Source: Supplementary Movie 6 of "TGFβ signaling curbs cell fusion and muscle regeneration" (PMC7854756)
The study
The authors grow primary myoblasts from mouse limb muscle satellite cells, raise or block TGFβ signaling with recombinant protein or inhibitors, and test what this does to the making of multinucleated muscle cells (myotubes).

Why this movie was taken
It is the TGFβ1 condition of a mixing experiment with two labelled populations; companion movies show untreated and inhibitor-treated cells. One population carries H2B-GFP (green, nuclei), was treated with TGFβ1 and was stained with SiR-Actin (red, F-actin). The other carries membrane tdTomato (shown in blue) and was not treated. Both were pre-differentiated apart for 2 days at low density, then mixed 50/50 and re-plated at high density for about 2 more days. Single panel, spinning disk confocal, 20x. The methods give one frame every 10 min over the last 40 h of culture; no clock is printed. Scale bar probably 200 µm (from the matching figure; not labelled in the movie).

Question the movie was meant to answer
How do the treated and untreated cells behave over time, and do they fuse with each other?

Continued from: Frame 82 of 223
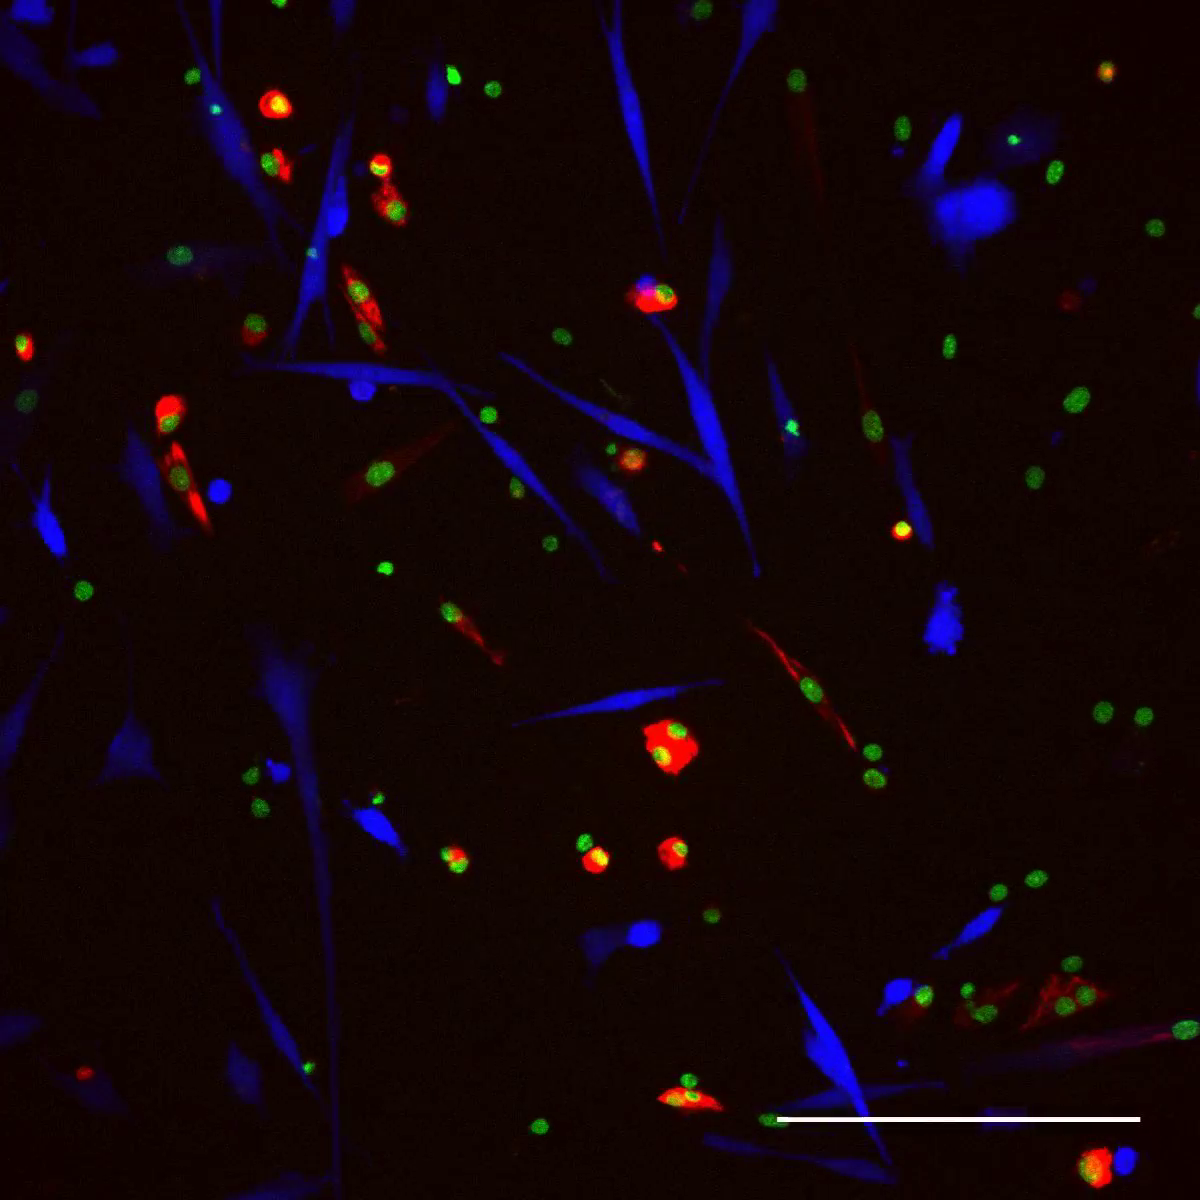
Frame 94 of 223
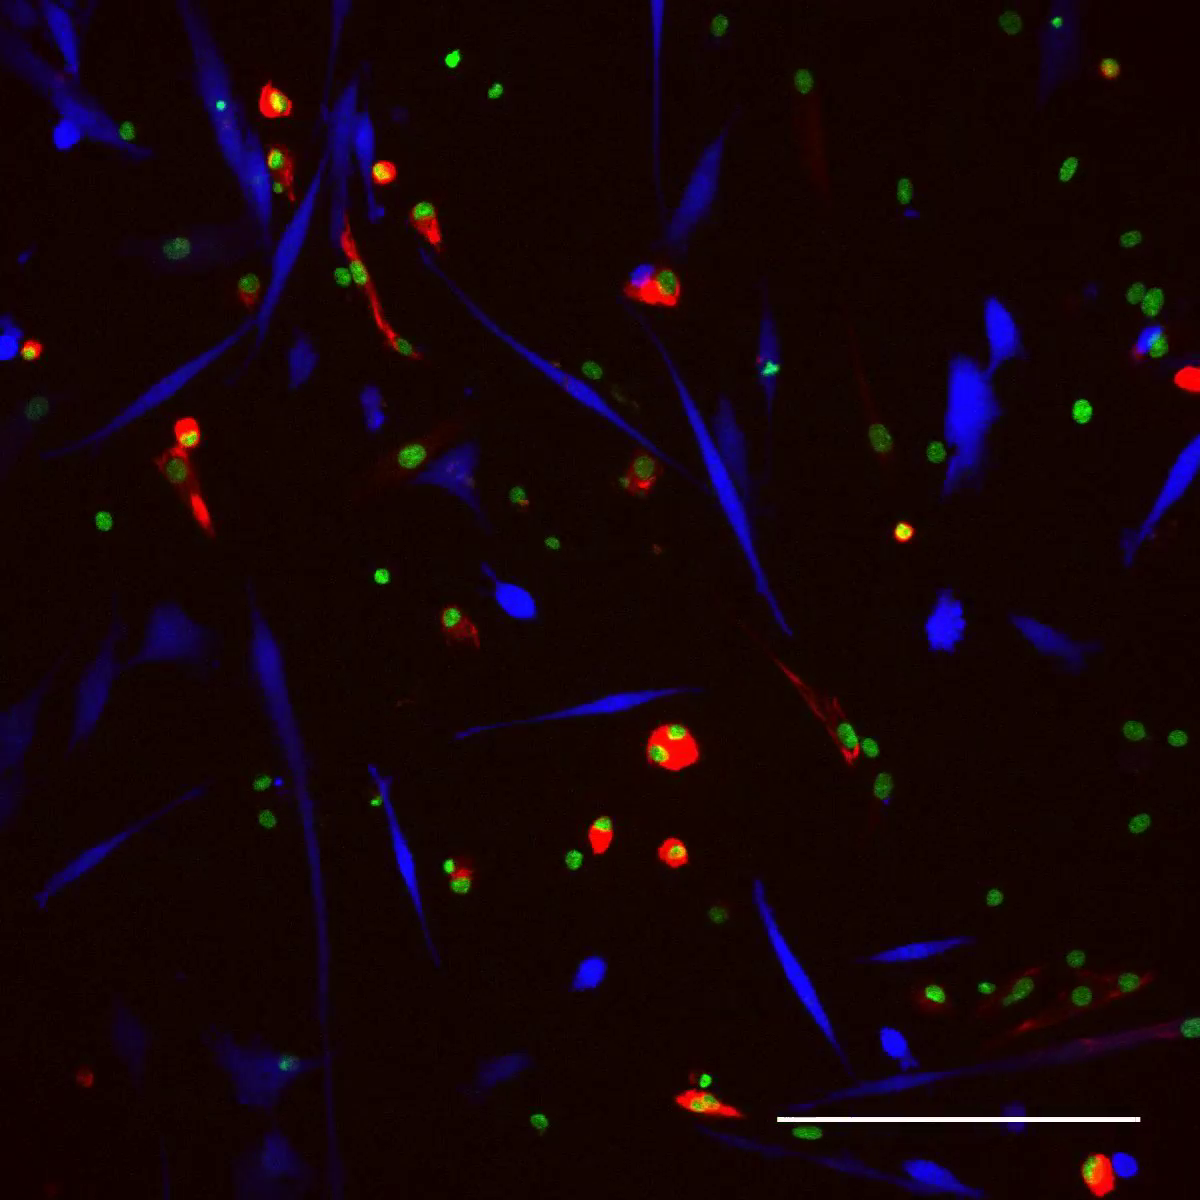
The untreated cells are testing and dropping contacts, so end-to-end alignment here is mostly reversible adhesion. Two tdTomato spindles joined near the upper left come apart: within about 20 minutes one collapses into a rounded body at its far tip, then crawls away, while its partner swings off separately. Two crossing central spindles slide in opposite directions, remaining distinct.

The edge candidate for mixed fusion behaves differently. Its nucleus barely moves, but the tdTomato- and actin-bearing spindle now runs without a visible gap into an untreated spindle, reaching at least 230 µm. This could be recruitment of a new partner, though tight tip contact looks identical.

Treated cells engage mainly each other. A long actin-rich spindle draws its nucleus about 30 µm toward two neighbouring treated nuclei, and the lower-right group spreads its nuclei along streaky actin. The shortened two-nucleus body re-extends, its nuclei separating to roughly 50 µm, so the earlier approach was probably contraction. None of these proves fusion.

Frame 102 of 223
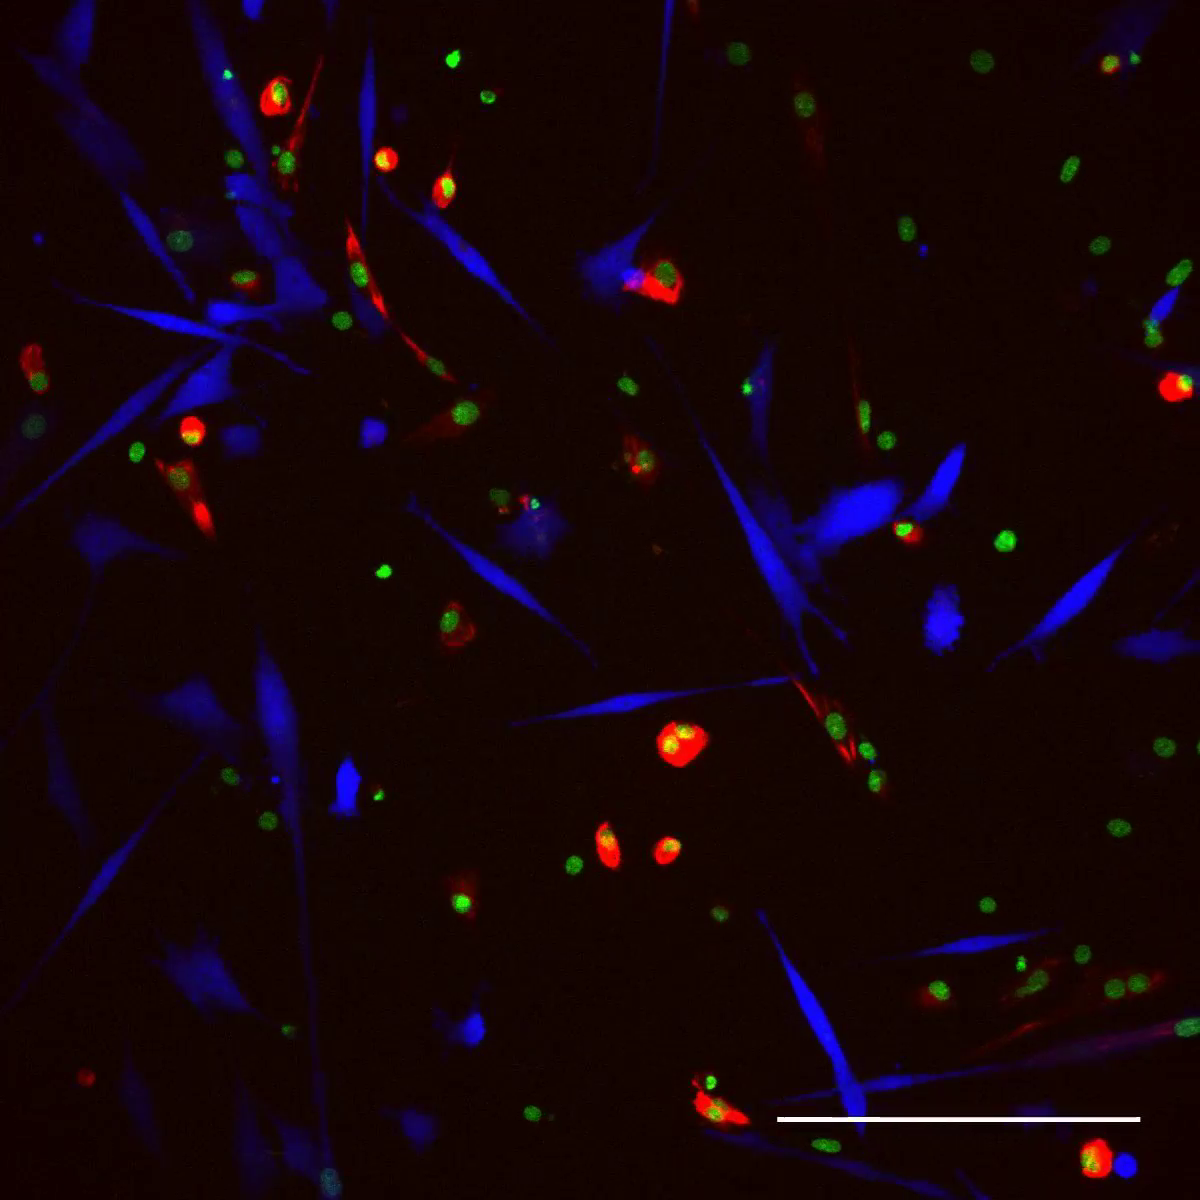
The untreated cells are now converging more than they merge. A large tdTomato cell crawls about 85 µm with a smaller one in its wake, passes several treated nuclei without acquiring any, and reaches another untreated spindle; the upper-left spindles also gather into a crossing cluster. Nearby, two untreated cells overlap, then separate.

Two untreated spindles reach the tip of a central treated, actin-rich spindle. No tdTomato spreads along it, so this is probably adhesion so far. A fan-shaped untreated cell leaves its treated neighbour and now overlaps actin and H2B-GFP fragments, more consistent with debris than fusion.

TGFβ1-treated cells can still move: one nucleus travels about 80 µm, mostly late in the interval. The re-extended two-nucleus body stretches further, its nuclei now about 65 µm apart and its actin thin between them, making two separating cells more plausible.

The edge candidate's nucleus stays put while a rounded untreated cell and a spindle's foot converge on its tail. The rounded cell can no longer be distinguished, through overlap or fusion.

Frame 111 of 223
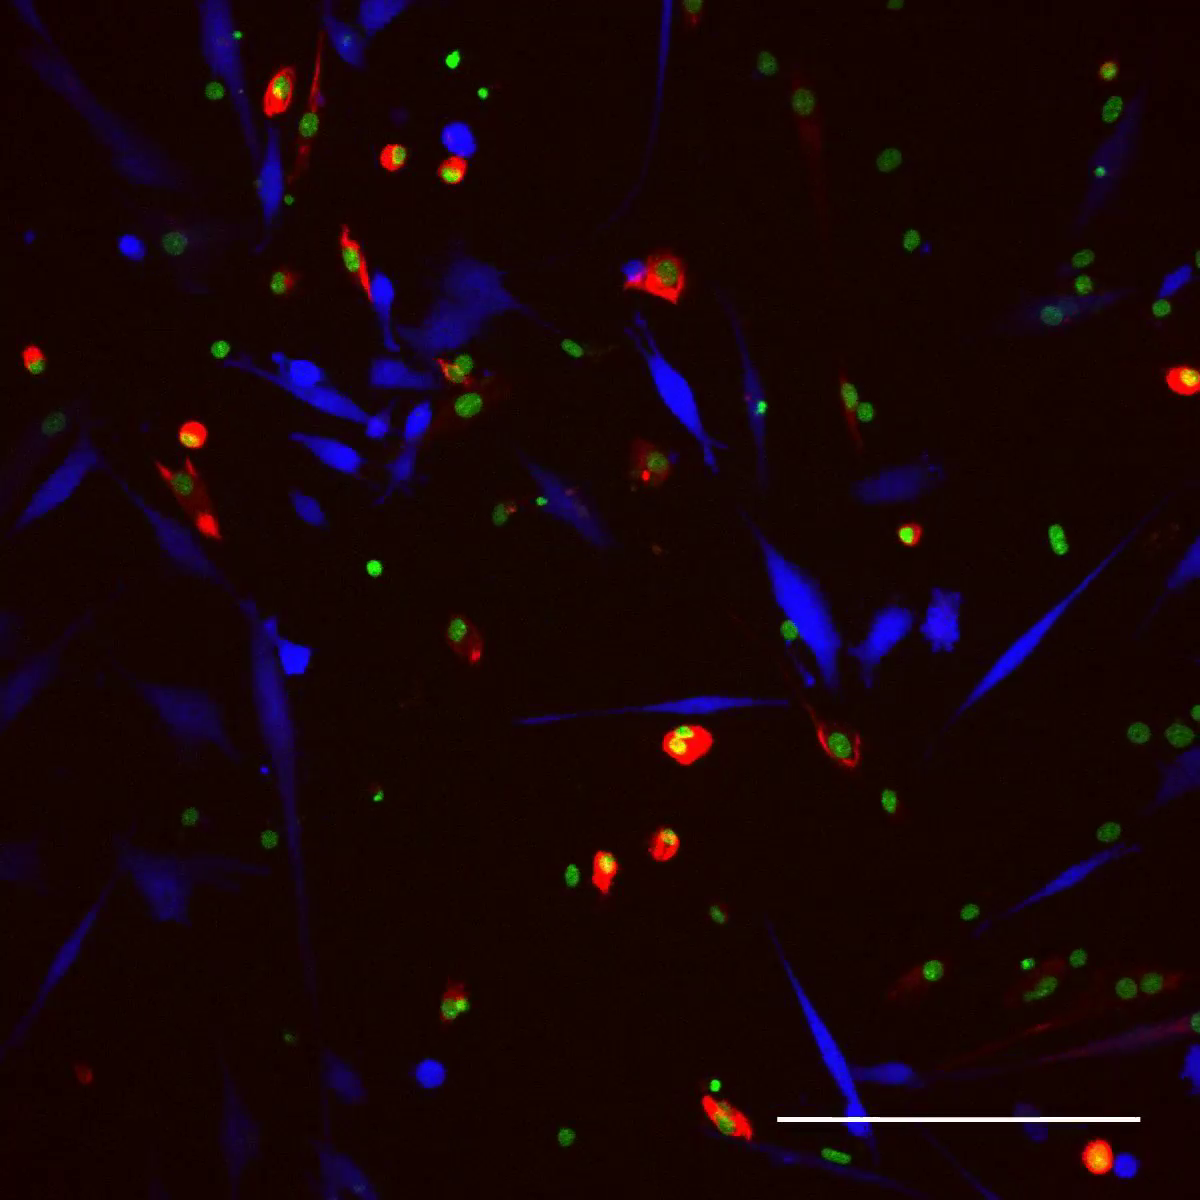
The untreated cells form close contacts and then drop them, so apparent merging here is mostly overlap. Those in the upper left pack into a tight knot beside treated nuclei, then disperse as separate cells. A broad tdTomato mass near the centre also splits, one spindle pulling away within about 20 minutes. Elsewhere an untreated spindle rounds up, touches two compact treated cells in turn and leaves without either nucleus. A fan-shaped cell crawls off its treated neighbour, whose small attached tdTomato body is probably a fragment rather than fusion.

The stretched treated pair is now about 85 µm apart with no actin between them, so they were probably two cells. The untreated spindle joined to the edge candidate retracts, arguing for tip contact over recruitment, although the candidate keeps tdTomato and actin.

Two new candidates need following. At the right edge a dim tdTomato spindle crawls into view already carrying two H2B-GFP nuclei, one clear and one much fainter touching it, and takes them about 60 µm in 70 minutes; if they share its cytoplasm, its fusion happened out of view. Another treated nucleus leaves the central treated group and reaches an untreated cell's flank.

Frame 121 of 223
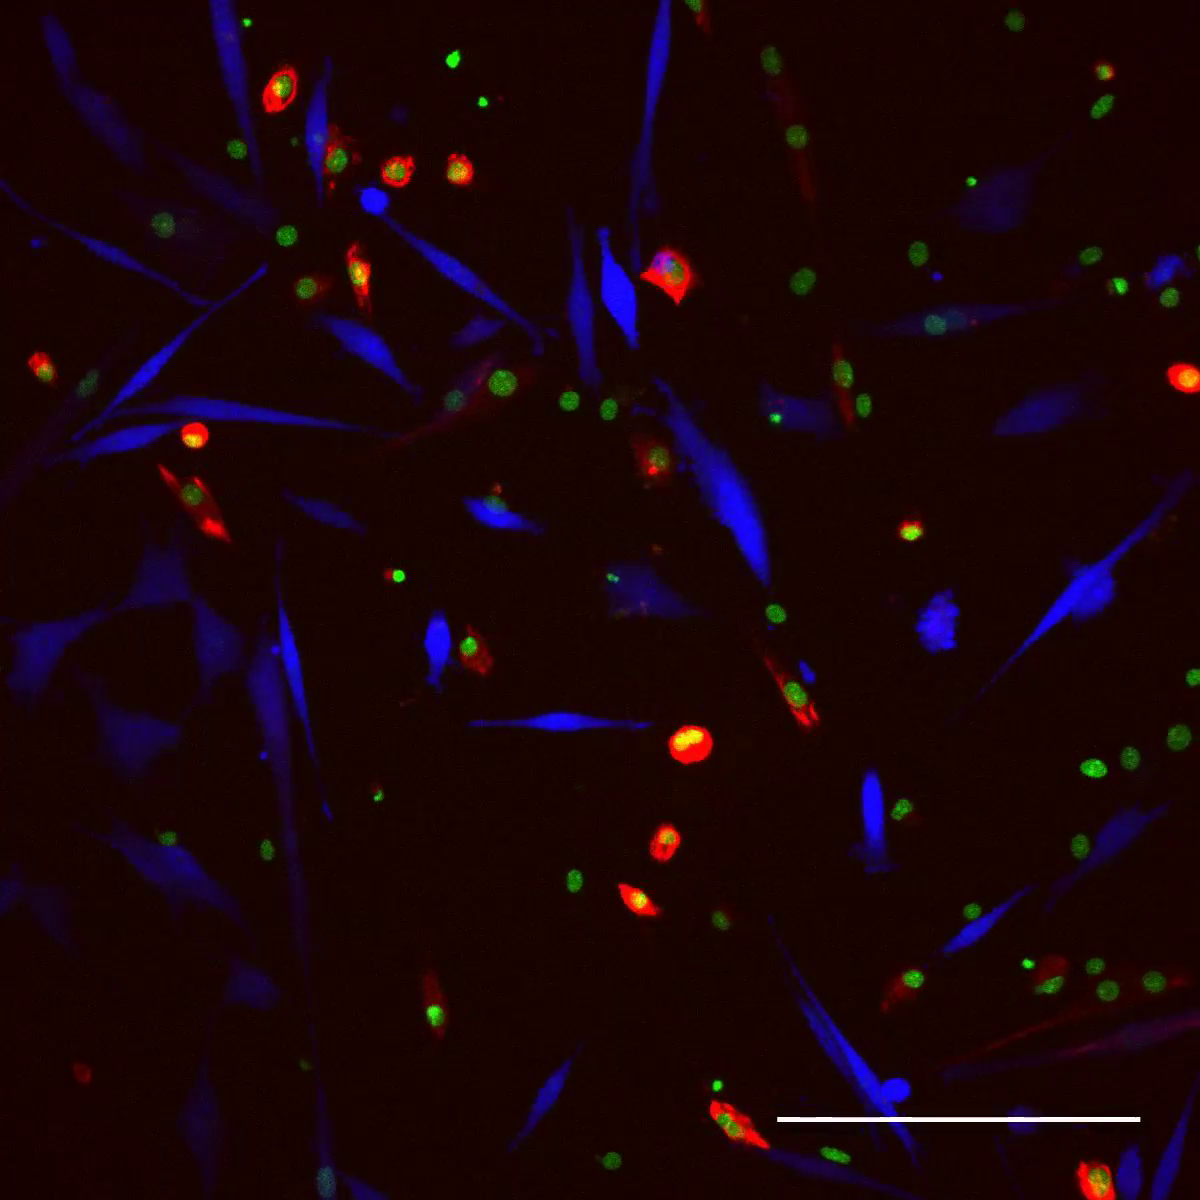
A treated cell takes up an untreated partner's membrane label here, the first mixed fusion that seems to be caught as it happens. In the central treated group, an actin-rich cell compacts against untreated neighbours and stays free of tdTomato; within 10 minutes, early in the interval, tdTomato appears around its nucleus, and the cell re-spreads over an hour as a spindle carrying both labels. The signal stays with this spindle after the untreated neighbours move off, which argues against overlap. Its nucleus is about as bright as before, so it is the treated partner's own. The brighter nucleus beside it sits in a separate, tdTomato-free treated cell.

The right-side candidate also holds together: its clear and faint H2B-GFP nuclei travel another 60 µm side by side in the dim tdTomato spindle, which argues against chance overlap. The faint one may be an untreated nucleus importing H2B-GFP made in shared cytoplasm, but that is a guess.

Two untreated spindles join into a body about 210 µm long, which then seems to split within roughly 10–20 minutes, so even sustained continuity can be adhesion.

Three untreated cells crawl with small, bright H2B-GFP bodies still inside, supporting engulfed debris. The lower-right edge candidate's nucleus leaves view, so that case can no longer be tested.

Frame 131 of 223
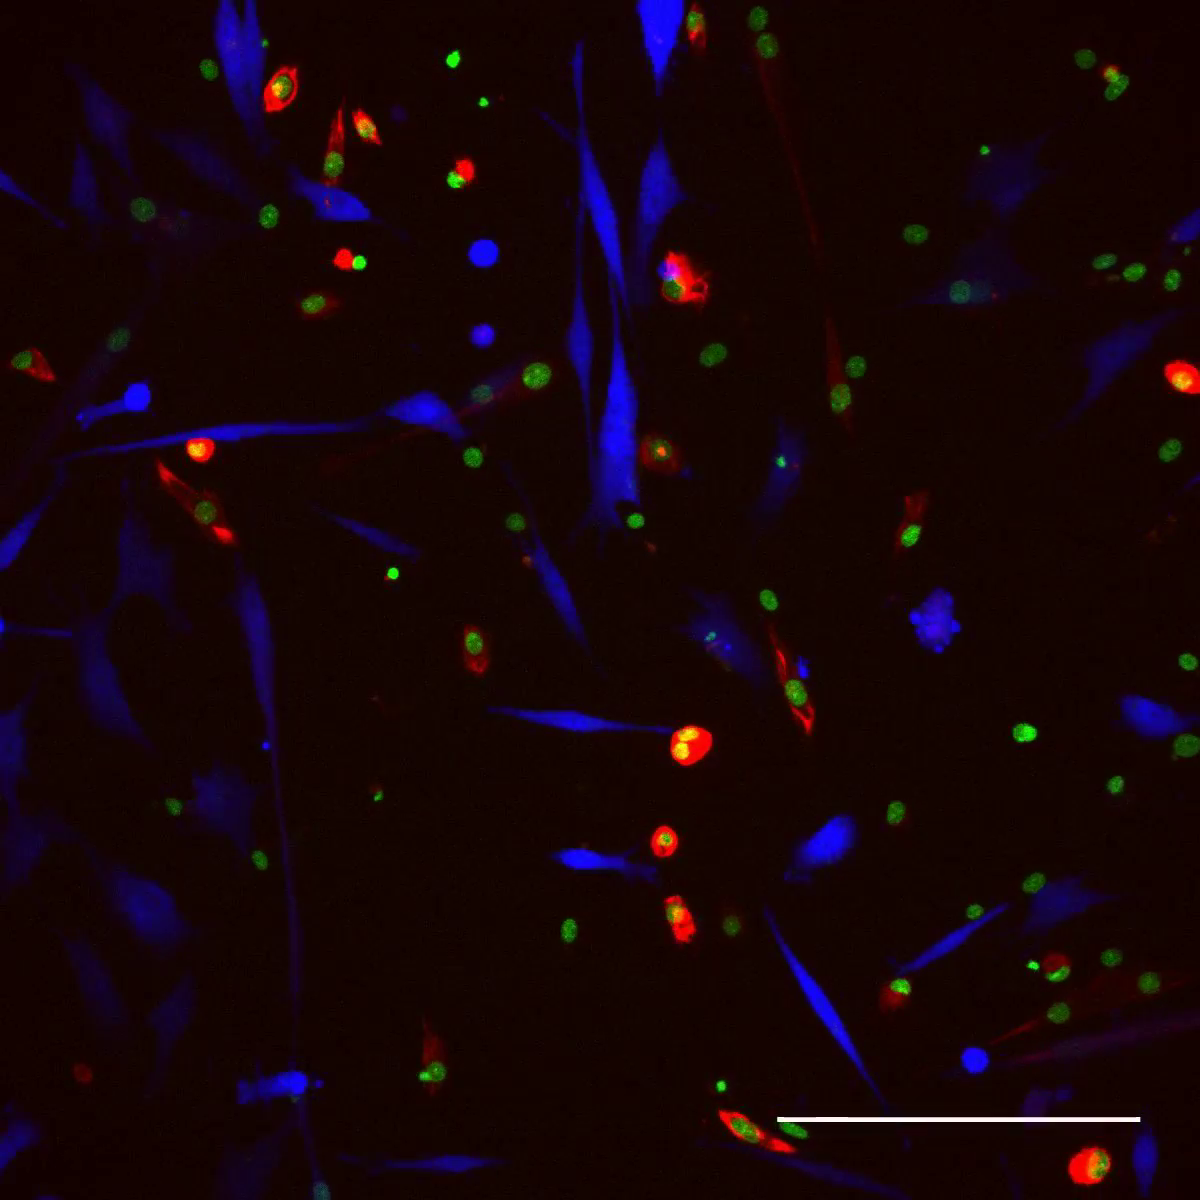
Treated cells are dying as others persist, which explains the small bright H2B-GFP bodies. In the upper left, an actin-rich treated spindle shrinks within about 30 minutes, then its compact H2B-GFP and SiR-Actin lie side by side as separate blobs, probably apoptosis. A second treated cell nearby looks similar.

Untreated cells crawl far without merging. One slides over 200 µm down a long tdTomato process on the left, using it as a guide. A large one advances to two untreated spindles and lines up with them, giving a body that could be fusion or overlap; one treated nucleus follows its tip but stays outside, while that nucleus's former neighbour is left behind, so the two were separate cells.

Both mixed cells persist. The right-side nuclear pair stays inside its tdTomato cell as that spindle broadens. In the centre the mixed spindle and the bright treated nucleus shift together by nearly 20 µm, but tdTomato stays sharply on the spindle and out of its neighbour, so these are still two adhering cells. Treated cells at the upper right now share a faint actin strand spanning two nuclear pairs, by contact or fusion.

